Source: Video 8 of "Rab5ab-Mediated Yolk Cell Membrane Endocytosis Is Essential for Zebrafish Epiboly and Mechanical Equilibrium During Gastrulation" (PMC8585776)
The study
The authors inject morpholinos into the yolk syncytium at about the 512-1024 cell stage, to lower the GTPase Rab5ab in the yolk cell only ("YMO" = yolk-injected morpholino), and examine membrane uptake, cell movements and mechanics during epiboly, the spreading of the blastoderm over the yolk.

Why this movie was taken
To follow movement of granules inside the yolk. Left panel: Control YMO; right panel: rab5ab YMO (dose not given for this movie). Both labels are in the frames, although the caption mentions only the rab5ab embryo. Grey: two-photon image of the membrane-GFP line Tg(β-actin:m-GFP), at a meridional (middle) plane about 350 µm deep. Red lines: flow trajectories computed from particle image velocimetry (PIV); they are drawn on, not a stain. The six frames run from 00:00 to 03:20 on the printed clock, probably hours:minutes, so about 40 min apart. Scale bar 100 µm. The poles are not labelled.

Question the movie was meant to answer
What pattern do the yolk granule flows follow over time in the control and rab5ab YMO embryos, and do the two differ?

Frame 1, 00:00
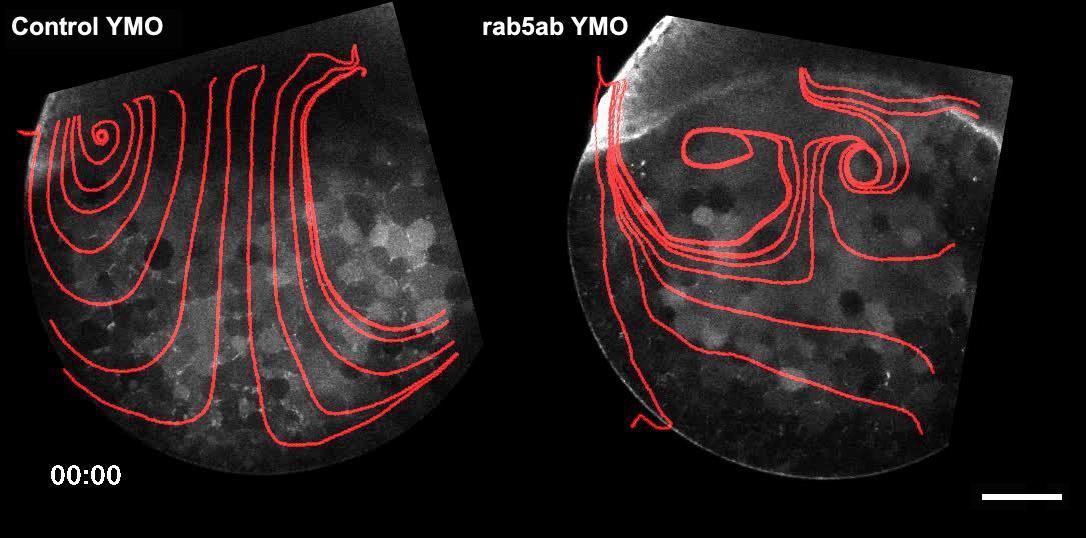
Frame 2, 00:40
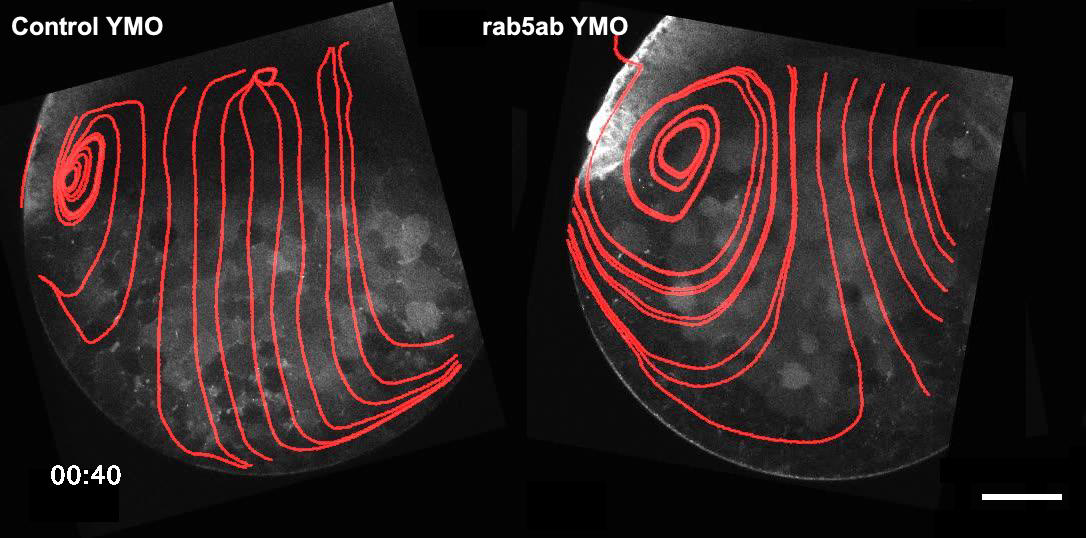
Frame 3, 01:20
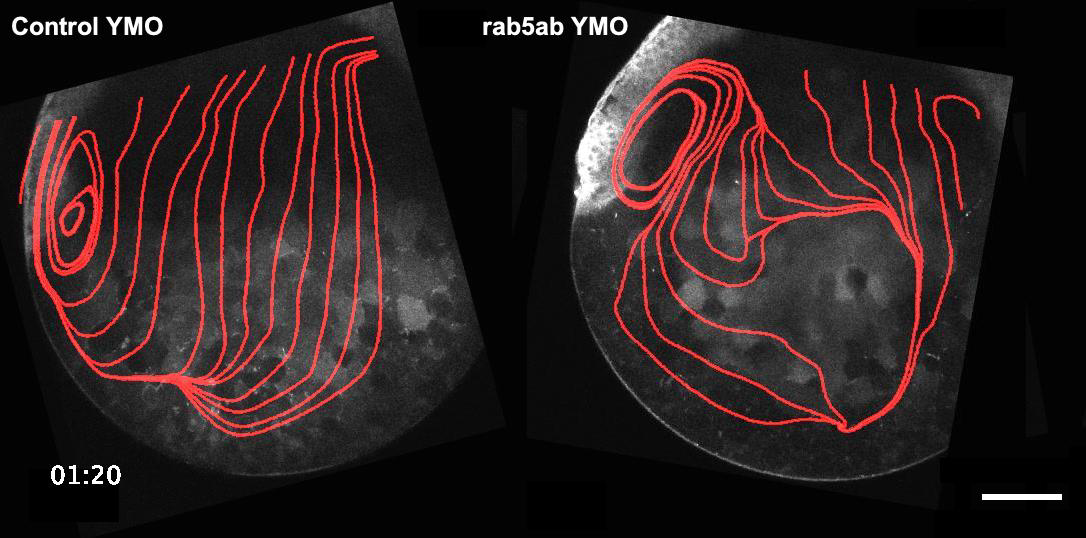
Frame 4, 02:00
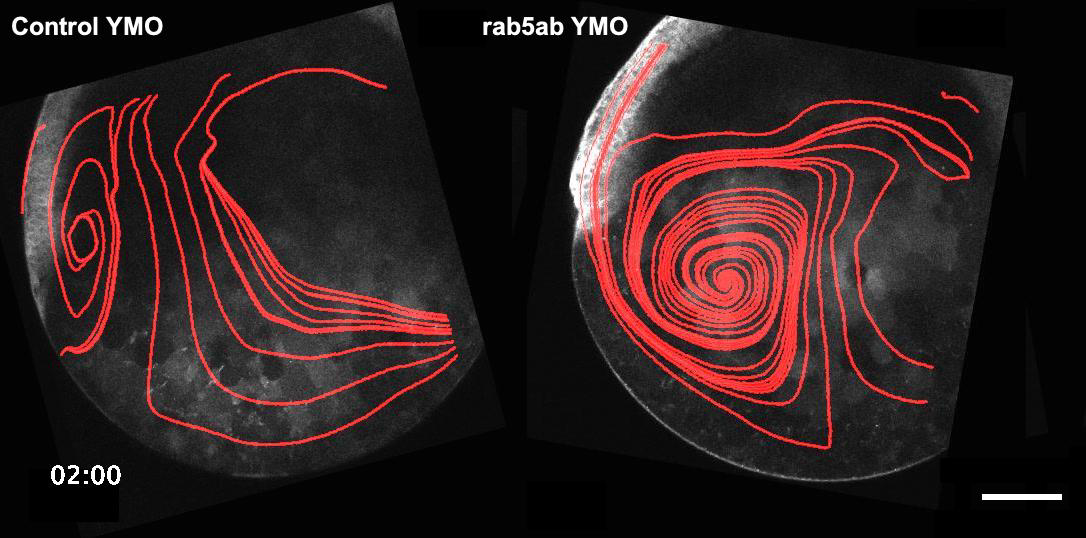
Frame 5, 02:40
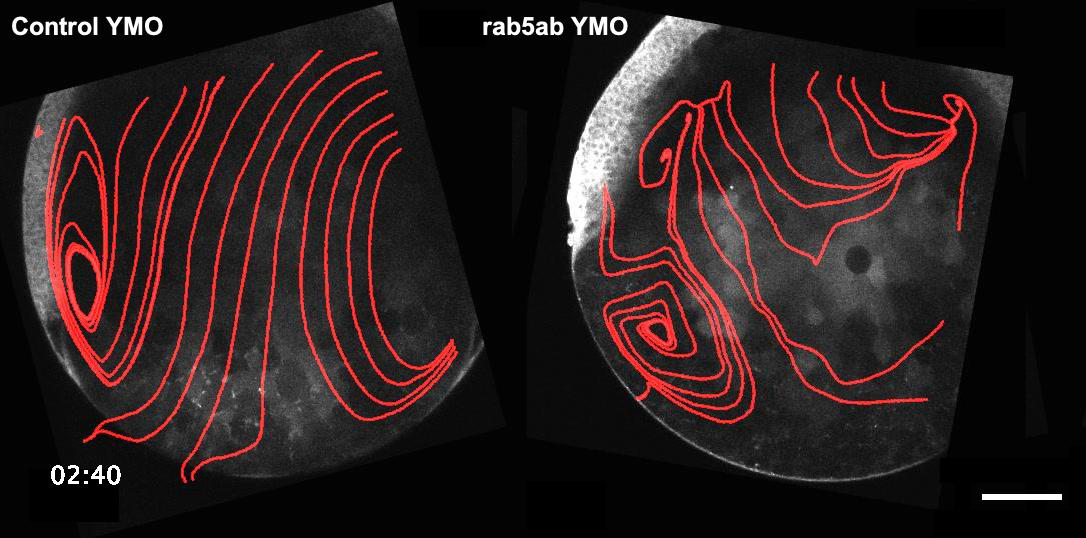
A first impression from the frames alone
Return flow per unit of margin advance does not look lower in the rab5ab yolk. In the frames, the rab5ab margin advances about 150 µm while the tracked dark inclusion rises about 65 µm, a ratio near 0.4. The control margin advances about 95 µm up to 01:20 while axial granules rise about 34 µm, also near 0.35-0.4. The slower rab5ab return stream may therefore follow simply from a slower margin, with the margin-to-yolk coupling roughly intact. The notes compare speeds per unit time and read them as possibly weaker traction. The inference is limited by few granules, rough measurements and one embryo each.

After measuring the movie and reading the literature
Slow yolk flow may just match slow spreading
In one rab5ab-depleted fish embryo the upward flow in the yolk centre was about half as fast as in one control, but the spreading cell sheet was slower too, so over the same stretch of travel both yolks rose about a third as far as the sheet edge advanced; one embryo of each cannot rule out a moderate difference.

The test that would decide this, replicate stage-matched embryos with both margins in view, cannot be run on these files. What follows rests on one control and one rab5ab embryo.

As the blastoderm spreads over the zebrafish yolk, yolk near the surface is dragged down and yolk near the axis returns upward. The paper says this circulation is uncoordinated and slower when Rab5ab is lowered in the yolk. The first reader asked whether the return is still low once the slower sheet is allowed for.

I tracked granules with the drawn lines masked and read the margin by eye on a fitted circle. The tracker recovered imposed shifts exactly and drift was small. Axial yolk rises 23.8, 18.8, 11.2 and 23.8 µm per 40 min in the control and 10.0, 16.2, 8.8, 10.0 and 6.2 µm in rab5ab. Both margins start near 77 degrees; rab5ab needs the whole movie to reach 104.5 degrees, which the control passes between 01:20 and 02:00. Over 79-104 degrees, rise per unit margin advance is 0.33 in both.

Several measurements lean the other way. At 79-95 degrees rab5ab is lower (0.34 v 0.44), as it is in deeper yolk (about 0.28 v 0.40). A different, probably misled, automatic margin would lower its whole slope to about 0.25. At 95-104 degrees the difference reverses, because the control itself is irregular. A difference near 30% either way is not excluded. The reader's control rise was also too small: 43 µm, not 34.

Elsewhere, one more rab5ab embryo (Movie 10) gives 0.39 falling to 0.11, without a control. Movie 9, one of each and crude, is not lower in rab5ab, but its yolk slides sideways. So an axial ratio does not answer the paper's claim of altered pattern.

The interpretation is partly supported. Slow return following the slow margin is the simplest account and fits the paper's passive granules. Intact traction is untested: in slow viscous flow the ratio is mostly geometric, and weaker traction would slow both together. The paper's reduced myosin and slower recoil point to weaker contractility.

A possible consequence, untested: if flow shape were unchanged, a 1.9-fold speed loss would predict about 3.6-fold less power, near the reported four-fold.

Figures 4, S3 and S4 do not plot flow against margin advance. The nearest opened paper is the source itself; only the normalisation is new, and the 2017 study it builds on could not be opened. It is a useful check to repeat on the authors' six and five embryos, not a discovery.

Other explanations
1) Return flow per unit advance is truly lower in rab5ab, at least early or deep: about 25%. For: 79-95 deg ratio 0.79, deep yolk 0.28 v 0.40. Against: interval spans 1; reverses at 95-104 deg; Movie 9 not lower.
2) Apparent equality is chance or measurement: about 20%. For: 1 v 1, irregular control slope, margin read by eye, a notch at the rab5ab margin, automatic slopes unusable. Against: tracker passes imposed-shift tests, drift small.
3) Weaker traction, as the notes read it: not exclusive with the best explanation; it may be why the margin is slow. The paper's reduced actomyosin and slower recoil favour it; the ratio neither supports nor refutes it.

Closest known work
Nearest opened: PMC8585776 (source; same embryos, same passive-granule premise, slower flow reported in time). What is left as new is only the division by margin advance, in 1 v 1 embryos. PMC12912265 (opened, passages): Camsap2a mutants share the delayed epiboly and slower cortical flow, with stage- v time-matched actin; passages returned do not treat internal granule flow. PMC5364273 (opened, passages): blastoderm stress deforms yolk granules; no margin-normalised flow in the passages read. Hernandez-Vega 2017, the cited source for vortices coupled to epiboly, was not found by search and my one attempt at an id failed; it may hold the wild-type ratio. Searches 20, 21, 27, 34, 35, 36, 39 found no such ratio.

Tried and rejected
Automatic margin finding in rab5ab near the edge and in both embryos deeper (notch, red lines). Movie 11 as a replicate (axis blanked; control frozen after about frame 46). Movie 9 as a precise replicate (arrows, tilt, control frozen after about frame 62). Control axial tracking in the last interval (no matches). Reading speed from the red lines: they do not carry it.

